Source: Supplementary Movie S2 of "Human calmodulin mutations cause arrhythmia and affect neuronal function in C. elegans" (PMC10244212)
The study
Calmodulin is a calcium sensor. The authors used CRISPR/Cas9 to make worms that produce human calmodulin from the worm's own gene (strain hcmd-1), then added single mutations found in patients with cardiac arrhythmia, and compared growth, rhythmic behaviours, movement and neuronal function.

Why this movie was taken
It is an example from a handling test. A worm on an agar plate is moved to another place on the plate with a platinum picker, as in routine maintenance, and its behaviour afterwards is watched. By its file name and the supplement, this one shows hcmd-1, which has human calmodulin without a patient mutation and is the comparison strain for the mutants. Adults of this strain were normally used at four days old. The view is a single greyscale panel with no fluorescent marker; the imaging set-up for this movie is not stated. The printed clock runs from 0.0 to 38.2 s. Scale bar 300 µm.

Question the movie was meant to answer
How does the worm's body move before and after it is handled with the picker?

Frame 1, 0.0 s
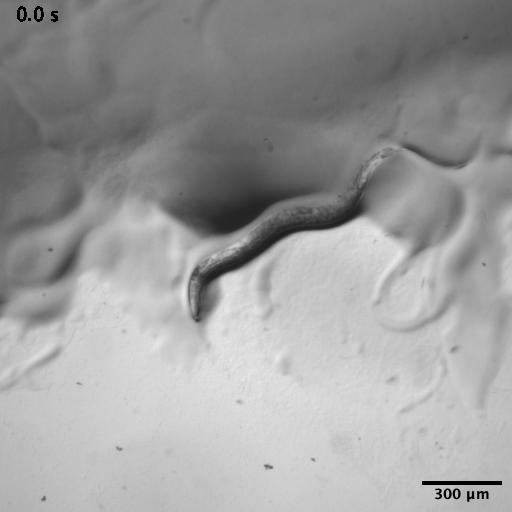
The animal is an adult-sized *C. elegans* hcmd-1 worm, whose own calmodulin gene now encodes human calmodulin. Worms crawl by passing dorsoventral bends along the body: cholinergic motor neurons contract body-wall muscle on one side while GABAergic neurons relax the opposite side, and stretch feedback helps carry the bend along. Premotor interneurons choose forward or backward travel, and touch receptor neurons feed into them, so a mechanical stimulus normally triggers escape. Calcium drives both muscle contraction and transmitter release. Calmodulin senses that calcium and adjusts channels and kinases such as CaMKII, so a faulty version could disturb excitability at several levels. The picker is a strong mechanical challenge to this circuit, and this strain shows whether human calmodulin without a patient mutation supports a normal response.

For now the worm is untouched, with no picker in view. Its body holds shallow alternating bends, with a sharper one near the free end, so muscle on opposite sides is contracted at different points along the body. That posture fits ordinary crawling, but one frame cannot show whether it is moving. The worm lies along relief in the surface, probably uneven agar or bacterial lawn, which hides its far end, so I cannot yet tell head from tail.

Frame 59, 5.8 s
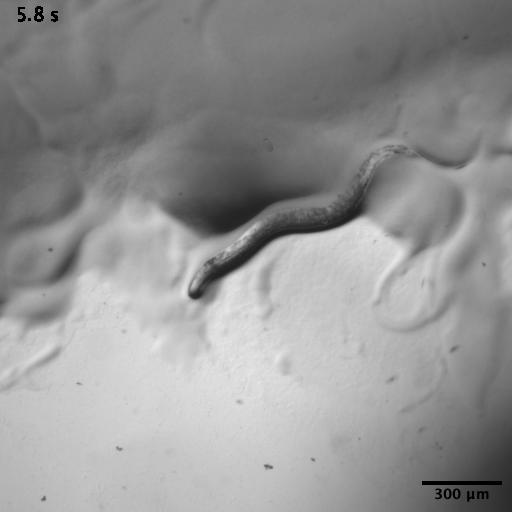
The worm moves only slowly before handling, so its motor circuit is active but at low drive. In the first 2 s or so the free end swings sideways and its sharp bend relaxes. From about 3 s this end draws back by roughly 100 µm, while more of the body appears at the far end. The main bends stay almost fixed on the agar, so the body is sliding along its own track instead of being dragged sideways, as expected when bends travel along a crawling worm.

The swinging, fairly blunt free end is very probably the head: a paler stretch behind its tip ends about 150 µm back at a dark band, as expected where the pharynx meets the gut. This is therefore most likely a slow reversal, which in other work is driven by AVA-type command interneurons acting on A-type motor neurons. Were this end the tail, the same slide would be forward creeping.

The dark blur now entering far from the body is probably the out-of-focus picker. It has not visibly touched the worm, so the drift looks spontaneous and gives a baseline before handling.

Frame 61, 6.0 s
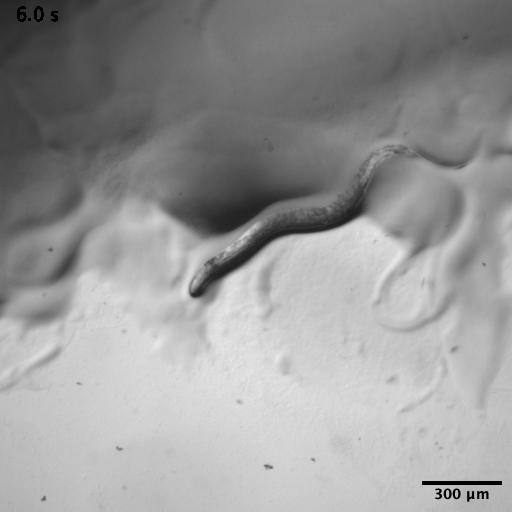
The worm does not visibly respond as the probable picker passes overhead. At 5.9 s the broad shadow lies across much of its body, and by 6.0 s it has moved past toward the opposite corner. Throughout, the bends keep their shape, the free end hardly shifts and the body is not dented or dragged, so the tool is most likely still above the agar and has not loaded the cuticle.

The gentle-touch neurons, which in other work fire when the cuticle is indented, have therefore probably had no direct stimulus. Dimming alone is a weak cue for a worm whose known photoreceptor, LITE-1, mainly drives avoidance of short-wavelength light. However, 0.2 s is short compared with this animal's slow movement, so a delayed reaction to vibration or moving air cannot be ruled out. This posture still counts as the pre-handling state.

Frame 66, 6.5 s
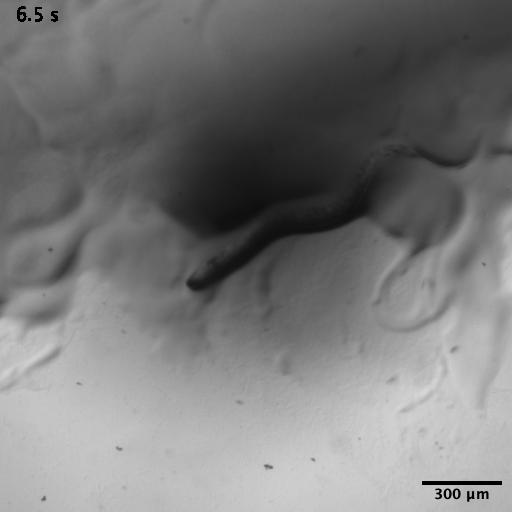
The worm makes a quick, local swing of its free end while the rest of the body holds still. Between about 6.1 and 6.3 s the last 100 µm or so unbends and the tip sweeps sideways by roughly 40 µm, then stays nearly straight. The main bends do not travel and the body does not slide, so muscle near the tip is being driven separately from the crawling wave.

That independence fits a foraging head movement and strengthens the guess that this end is the head. In other work, head neurons such as RMD and SMD steer head and neck muscles in this way, although a tail flick is not excluded.

The swing is over before the probable picker's shadow returns at 6.4 s, so this second approach did not cause it. It may be spontaneous, like the earlier swing, or a delayed reaction to the first pass. By 6.5 s the shadow covers most of the body, but the worm is not visibly displaced or dented, so contact is not yet evident.

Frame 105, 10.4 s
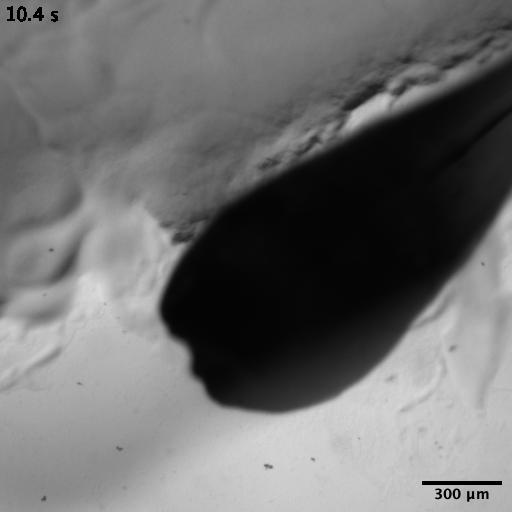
The worm now probably receives its first strong mechanical stimulus, but the picker hides its response. Until 8.4 s it makes no visible escape: the main bends hold at 7.2 s, and the free end only edges outward by about 40 µm, then stays near that spot as the tool descends. In the clearer light around 7.1 s that end looks more tapered but keeps its pale, pharynx-like stretch, so it remains the probable head.

By 9.1 s the picker is in sharp focus, and by 9.8 s the surface beside it is disturbed, so it has reached the plate. Agar where the worm's tip lay is then uncovered and empty, meaning that end has withdrawn or been dragged or lifted. By 10.4 s the picker has shifted again, leaving scraped material along one side.

Such broad loading would probably excite anterior and posterior touch neurons (ALM/AVM and PLM) through MEC-4 channels, plus harsh-touch neurons such as PVD. These inputs favour opposite directions of travel, so the behaviour after release will be more telling.

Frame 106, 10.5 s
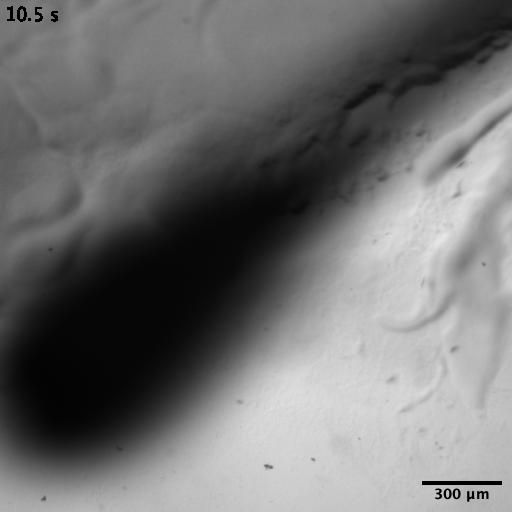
The worm has probably just been picked up, which would end its crawling by taking it off the agar. Within about 0.1 s the picker shifts and goes out of focus, as expected if it is rising, and it exposes much of the torn surface it was covering. I can see no complete worm body there. The thin curved ridge and the elongated feature beside the scrape could be tracks or folds in the agar, and neither moves in a way that shows it is alive. The worm may instead still be hidden beneath the picker.

If it is lifted, its bends lose the sideways grip on agar that turns them into travel. In other work, lower external load changes stretch feedback and shifts worms toward faster, swimming-like bending, but sticky bacteria on a picker could hold this one still. No movement of its own is visible, so this interval says nothing yet about how human calmodulin supports the response to handling.

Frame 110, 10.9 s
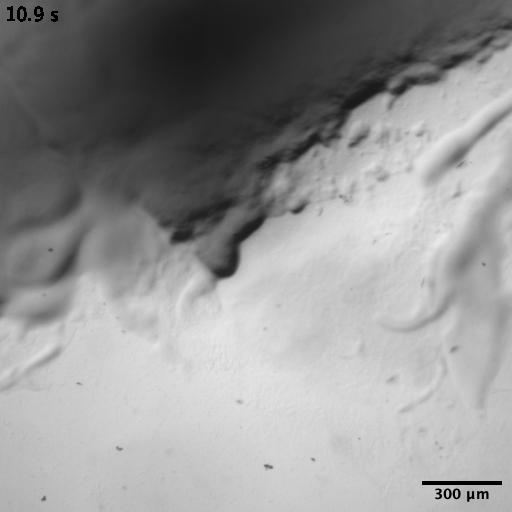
The worm has now most likely left the agar on the picker. Between 10.5 and 10.9 s the tool lifts and withdraws, blurring and fading, and the uncovered scrape holds no recognisable adult body. This weakens my earlier alternative that the worm was merely hidden beneath the tool, although part of the surface is still in shadow. The short tapered ridges beside the scrape keep their shape and position once exposed, so they are probably folds or tracks in the lawn and agar, not a resting worm.

If the worm is on the tool, a film of bacteria and moisture probably holds it. In other work, gentle-touch neurons respond mainly when force begins or ends and adapt to steady pressure, so pick-up and later release could act as separate stimuli. That would engage the escape circuit again when the worm is put down. None of this neural or muscle activity is visible here, so human calmodulin's performance remains untested until the worm reappears.

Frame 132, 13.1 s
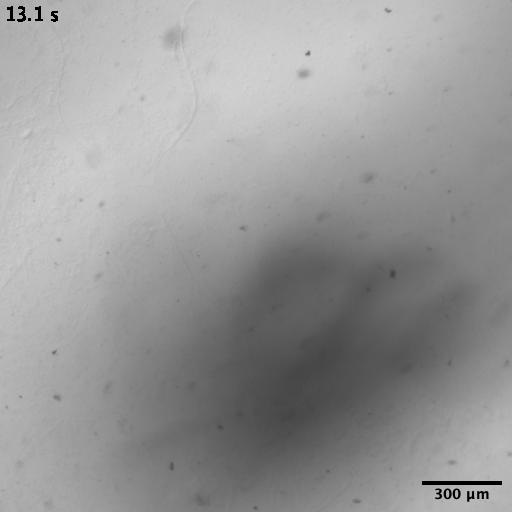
The worm is probably in transit on the picker, away from both its old site and the agar it will be released on. Until 11.8 s the old site brightens as the tool's shadow clears, and neither the scrape nor the nearby ridges move or show an adult body, which strengthens the pick-up reading. Between 11.8 and 11.9 s the view jumps straight to smooth, worm-free agar, so part of the transfer may have been left out and the time the worm spent off the agar is uncertain. By 13.1 s a broad, out-of-focus shadow has come in, most likely the picker returning with the worm. No body can be made out within it, so release is not yet visible.

The thin curved line here stays fixed and is probably an old crawling track.

This surface seems to carry little bacterial lawn. In other work, dopaminergic neurons sense bacterial texture and slow crawling, so faster movement after release could reflect lost food contact as well as escape from handling.

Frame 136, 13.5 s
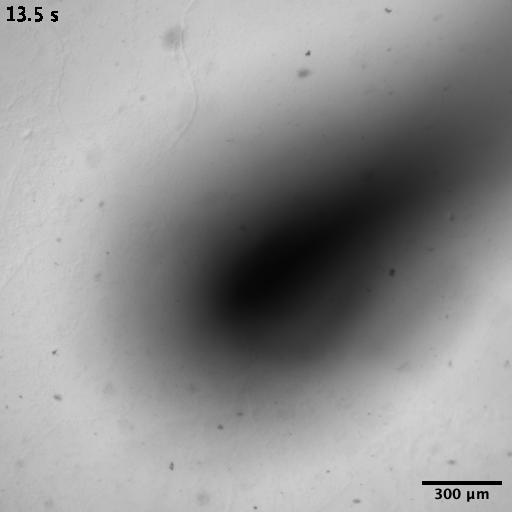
The worm is probably still held on the picker just above the agar, so its crawling circuit has no surface to push against and cannot produce travel. Between 13.1 and 13.5 s the shadow moves and condenses into a darker core, as expected if the tool is coming down. The agar specks and the old track beneath it stay sharp and in place, so neither tool nor worm has visibly touched down.

A faint rounded outline at the tool's tip at 13.2 s could be a curled worm, a bacterial film or the flattened platinum itself. It blurs as the tool moves, so it is not evidence of muscle activity.

If the worm is there, touchdown will reload its cuticle and could re-excite touch neurons that have probably adapted to being held. Its response to handling therefore cannot be judged yet.

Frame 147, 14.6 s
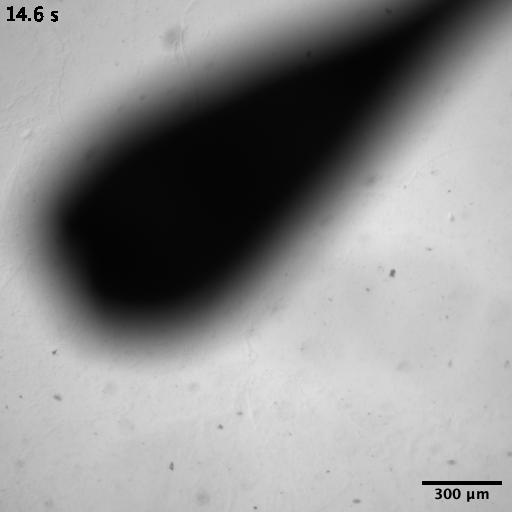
The worm, if it is on the tool, is still being carried down and has probably not yet been reloaded against the agar. From 13.7 s the picker shifts back across the site and its edges steadily sharpen, as expected if it is nearing the focal plane. They are still soft at 14.6 s, and the exposed specks and old track stay in place, so touchdown is not visible.

The tool now resolves into a broad, flattened blade, which makes platinum the likelier source of the rounded outline I noted at 13.2 s. At roughly 0.7 mm across, it could hide most of a bent adult on its underside. No head or tail projects beyond its edge and nothing bends there, so the worm is not visibly thrashing free, but an opaque blade cannot show whether its muscles are quiet. Held in a bacterial film, it could be contracting without moving visibly.

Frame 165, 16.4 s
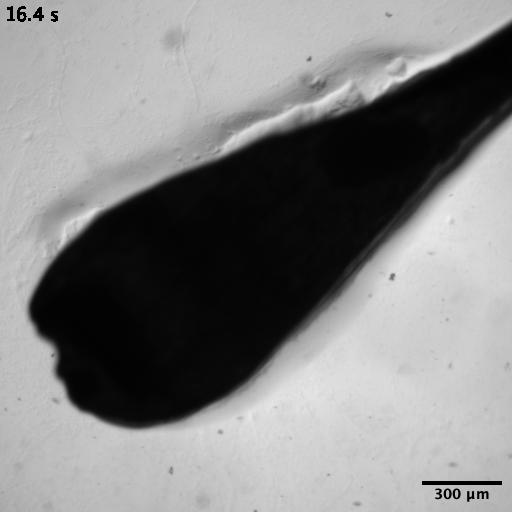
The worm, if it is carried beneath the blade, is probably being pressed back onto the agar and wiped off, which would load its cuticle again and end its time without traction. The picker comes into sharp focus by 15.5 s. A thin rim forms along one edge at 15.8 s, and by 16.1 s the surface beside the shaft is disturbed, so touchdown falls at about 15.8-16.1 s. The blade then slides sideways by roughly 200 µm, leaving ridged material along its trailing edge by 16.4 s, while the surface specks shift slightly, as if the agar is being pushed.

That sliding shear probably breaks the bacterial film holding the worm. It is also a changing force, to which touch neurons respond better than to steady pressure, so escape circuits could be re-engaged. The ridge looks like lawn or torn agar, and the blade's notched tip keeps its shape, so neither shows a living body. Release and any muscle response remain unseen.

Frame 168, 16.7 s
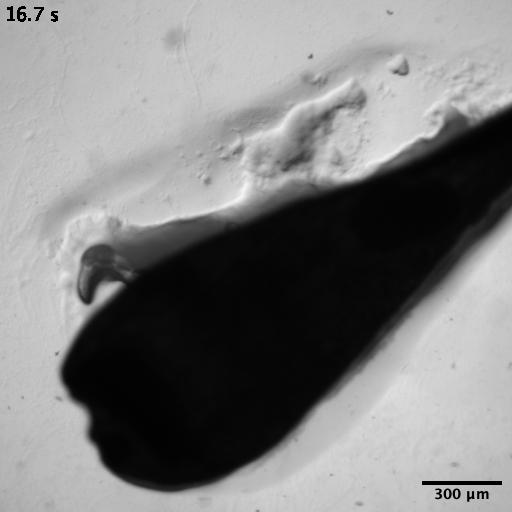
The worm is now being released: part of a body emerges at about 16.6 s as the blade wipes sideways, and by 16.7 s it shows as a smooth, sharply hooked segment with a rounded tip, roughly 50-75 µm thick, as expected for an adult. This strongly supports the earlier reading that it was picked up and carried.

Once exposed, the hook's outer curve stays in place while the blade slides a further 75 µm or so past it, so the worm is being uncovered, not crawling out, and at least this end now grips the agar. A grey film still bridges blade and surface, probably bacteria and moisture peeling off, and the rest of the body is hidden.

The hook is much tighter than the pre-handling bends. One side's body-wall muscle may be strongly contracted, or shear may have folded the end passively; 0.1 s of exposure cannot separate these, or tell head from tail. Unloading of the cuticle could now excite touch neurons.

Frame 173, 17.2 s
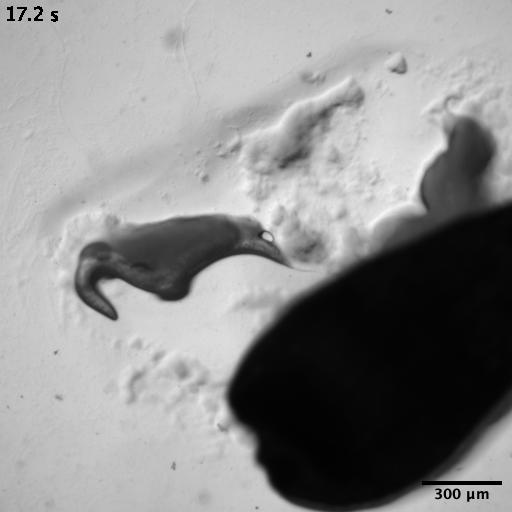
The worm is now off the picker and already moving one end under its own power, so the motor circuit has survived the transfer. The blade slides clear and uncovers roughly 1.1 mm of body, about a whole adult, with alternating bends. The end last exposed thins to a fine whip-like tail, which makes the hooked, blunter end the probable head.

That end's tip swings and extends by about 130 µm in 0.5 s, speeding up after 16.9 s although the blade is well away from it. Elastic recoil after bending would normally be fastest at first, so active neck and head muscle contraction is more likely.

The main bends hold their places, so no crawling wave is yet visible. A grey film, probably bacteria and moisture, spans the body's concave side and may resist bending by adhesion and surface tension. Touch input at release could be driving the head, but this brief movement cannot distinguish escape from searching.

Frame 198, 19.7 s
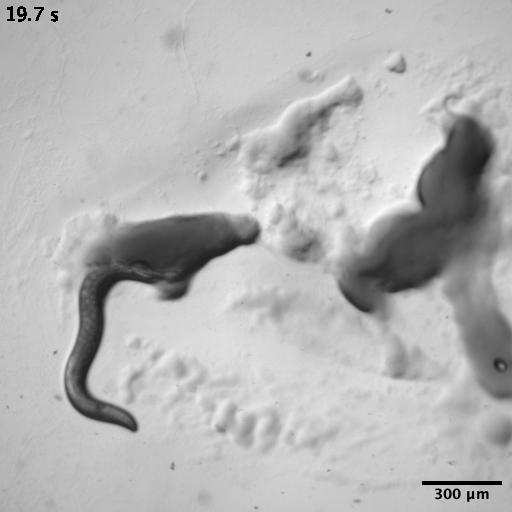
The worm now crawls forward out of the film that held it, so its locomotor circuit quickly rebuilds a full crawling wave after handling. Its blunter end advances while the whip-like tail slides into the film and is lost from view by about 18.4 s, which makes the head assignment firm. Roughly 400 µm of extra body emerges in 2.5 s, about 160 µm/s and several times faster than the slow drift before handling.

The head swings one way until about 18.9 s, then bends sharply the other way. The body follows through these bends as they stay nearly fixed on the agar, so muscle contraction is passing headward to tailward. In other work, AVB interneurons and B-type motor neurons drive this. The blade uncovered the tail last, so posterior touch input may favour forward escape, though lost food contact could also speed crawling.

The midbody bulge stays behind as the worm leaves, so part of the bend I described at 17.2 s was film outline.

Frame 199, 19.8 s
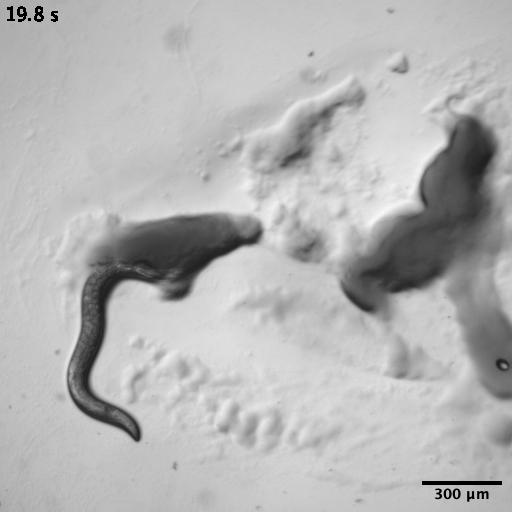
The worm is unwinding its sharp head bend and swinging its head the other way, so its head motor system is probably passing into the next half-cycle of the crawling wave. The bend was deepest about 0.4 s earlier, and the nose is now almost in line with the neck. Within this last 0.1 s the nose moves roughly 35 µm, mostly sideways. Meanwhile, that bend and the one at the film's edge keep their places on the agar, allowing for a slight drift of the whole view. Forward crawling at the earlier pace would account for only about 15 µm, so most of this movement is head bending.

In other work, SMD and RMD neurons alternately contract dorsal and ventral head muscle, and stretch feedback among B-type neurons passes each bend tailward. A brief foraging flick would look the same over this interval; the new bend must travel down the body to count as part of the wave.

The paler stretch behind the nose, about 150 µm long and probably pharynx, supports the head assignment.

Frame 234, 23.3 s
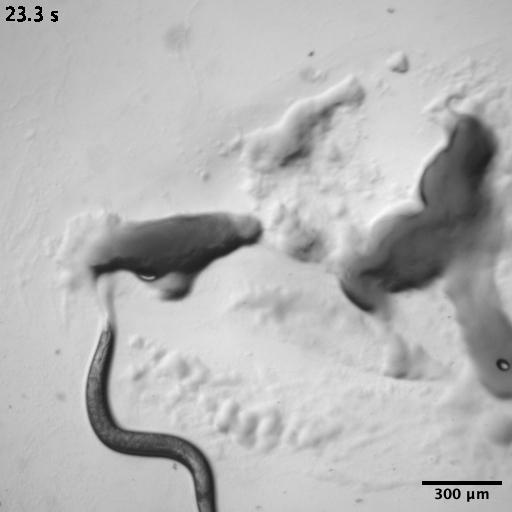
The worm frees itself from the film by forward crawling, so its locomotor circuit sustains a wave after handling. The head movement seen at 19.8 s was not just a foraging flick: the bend it leads into passes back along the body to about midbody by 21.6 s. The head curls deeply the other way at 21.4 s, partly relaxes, curls again at 22.0 s and turns back by 22.7 s, giving a cycle of roughly 2-2.5 s.

Progress stalls at first. From about 20.2 to 21.5 s almost no further body emerges, while bends slip tailward over the agar by 200 µm or more. Adhesion holding the tail is the probable cause. From about 21.6 s the newest bend grips and the body advances at roughly 200 µm/s, although the tail is still in the film. The tail is nearly clear by 22.7 s and moves at about 235 µm/s over the last 0.4 s as the head leaves the view. Recovery before the tail comes out suggests rising pull from the front, by AVB and B-type neurons driving better-gripping bends, as well as falling drag.

The pale strand behind the tail is probably film or its track, perhaps including the translucent tail tip. Human calmodulin thus supports coordinated bending here.

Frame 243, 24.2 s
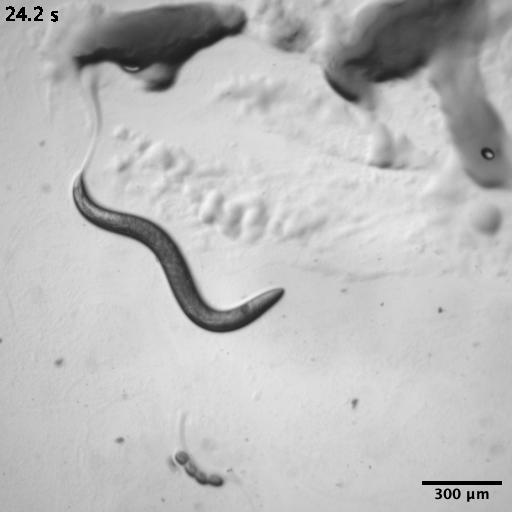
The worm now crawls forward efficiently, with its bends converted into travel and little slip. Once the moved view is aligned on the scraped agar, the tail advances about 240 µm in 0.9 s (roughly 270 µm/s). The nose, straight at 23.4 s, bends sharply by 23.6 s, and the body then follows through that bend, which shifts only about 50 µm over the agar as it passes toward the neck. The older bends also nearly hold their places. This fits head motor neurons starting each bend and B-type neurons, with stretch feedback, relaying it tailward.

The slip seen earlier has largely gone now that the tail is out of the film, which fits adhesion as one cause. Speed has risen only gradually since the body began to pull free and does not fall back, so this is sustained forward drive and not brief elastic recoil, though escape and lost food contact remain inseparable.

The pale strand lengthens by about the distance the tail travels and follows its former path, so it is mostly a track or trailing moisture, with at most a short piece of translucent tail tip.

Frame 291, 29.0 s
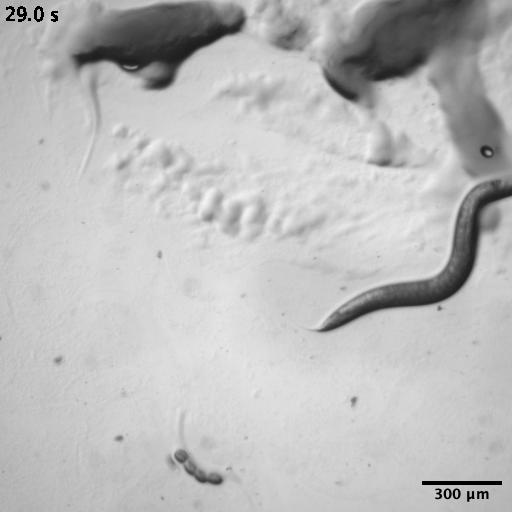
The worm keeps running forward with no visible pause or reversal, so its forward circuit holds a steady rhythm at least 12 s after release. The tail travels about 1.1 mm along the body's path in 4.8 s (roughly 240 µm/s), without clear slowing. The nose swings to alternate sides with a cycle of about 1.9-2.0 s, only slightly shorter than when film held the tail. A deep bend made at the head at 25.8 s is near the tail by 28.2 s, yet shifts only about 130-150 µm over the agar: head motor neurons probably start each bend, and B-type neurons and stretch feedback relay it tailward.

The run also curves round toward the scraped film. Unequal dorsal and ventral head bending could produce this, perhaps steered by bacterial cues, though a random curve looks the same.

The pale strand stays behind as the tail leaves it, so it was track or moisture, not tail tip. Sustained speed fits arousal by handling, since transfer with a platinum wire can raise crawling speed for minutes (PMC8932558), or lost food contact; slowing on reaching lawn would favour the latter.

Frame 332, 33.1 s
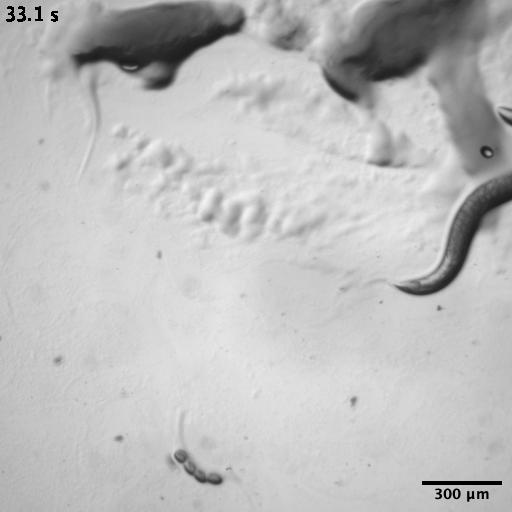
The worm switches from forward to backward crawling and then forward again, so both locomotor circuits work after handling. The tail advances at about 250-280 µm/s until about 30.3 s, then leads the body backward by roughly 250 µm by 31.0 s, at 400 µm/s or more. The body then pauses until about 31.8 s, and by 33.1 s is moving forward again at about 270 µm/s. In other work, AVA-type interneurons and A-type motor neurons drive such reversals while the AVB/B-type forward pathway is suppressed. The start of the reversal lies out of view: the head may have met torn agar or film. A spontaneous reversal, common after food loss, is also possible, but in other work those run at about the forward speed (PMC8932558), so this faster one hints at a trigger.

From about 32.9 s a tapered tip appears near the film, pointing back alongside the body. It is probably the head in a deep bend, as in the omega turns that often follow reversals, though another worm is possible.

The lack of slowing before the reversal gives no support to food contact calming the worm.

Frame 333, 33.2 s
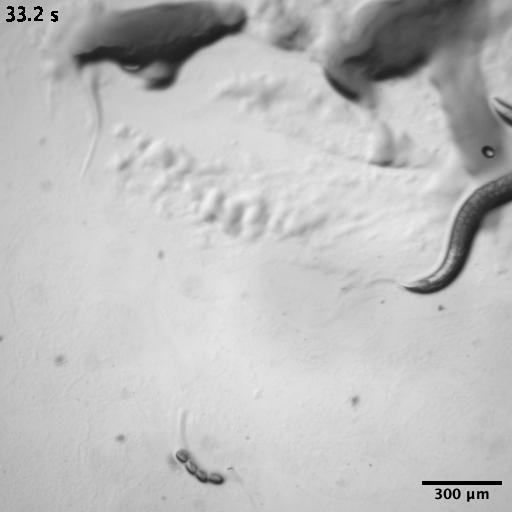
The worm keeps crawling forward, and the match between its two visible ends favours the reading that it is folded in a deep turn. In about 0.1 s, allowing for a slight drift of the view, the tail advances roughly 30 µm along the body's path. The tapered tip beside the film extends by a similar 35-40 µm, exposing more of a pale-centred, narrow end. The body bends barely shift over the agar, so the forward wave still has good grip.

The tip also swings away from the trunk, toward the film's edge, and not back along the body. If it is the head, neck muscle is probably starting to open the bend, as when a worm leaves an omega turn. In other work, SMD and RIV neurons help produce the deep ventral bend of such turns. A foraging head swing would look the same over so short a time. The connection between the two ends lies out of view, so a second worm is still possible.

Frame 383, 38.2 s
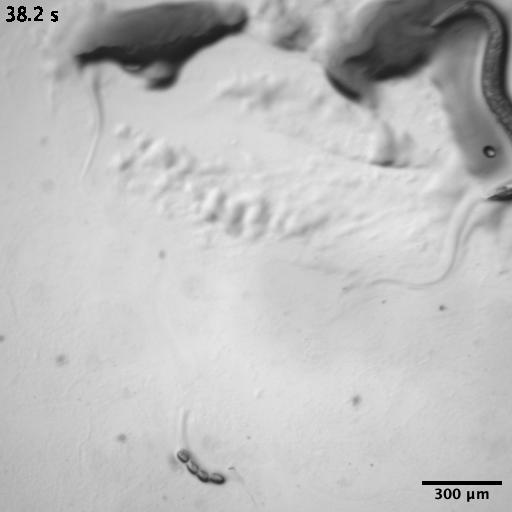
The worm leaves its deep turn crawling forward, then reverses again, so after handling it can still switch direction. Its two visible ends move together: as the head advances beside the film, the tail follows at about 240 µm/s, easing to roughly 170-190 µm/s by 35.7 s. Both ends then retreat between 37.4 and 38.2 s, making one folded animal much likelier than two.

The head bends onto the film by 35.7 s and curls deeply by 36.5 s, but gains little ground by 37.4 s. It then backs up by about 200 µm or more while the tail re-enters along its own track. In other work, AVA interneurons and A-type motor neurons drive such reversals. Nose touch or adhesion at the film is a possible trigger, and the modest slowing might reflect bacterial contact, but a spontaneous reversal looks the same.

Overall, this worm goes from slow drift before handling to vigorous, coordinated crawling after release. Human calmodulin supports that here, although one animal cannot show equivalence to worm calmodulin.

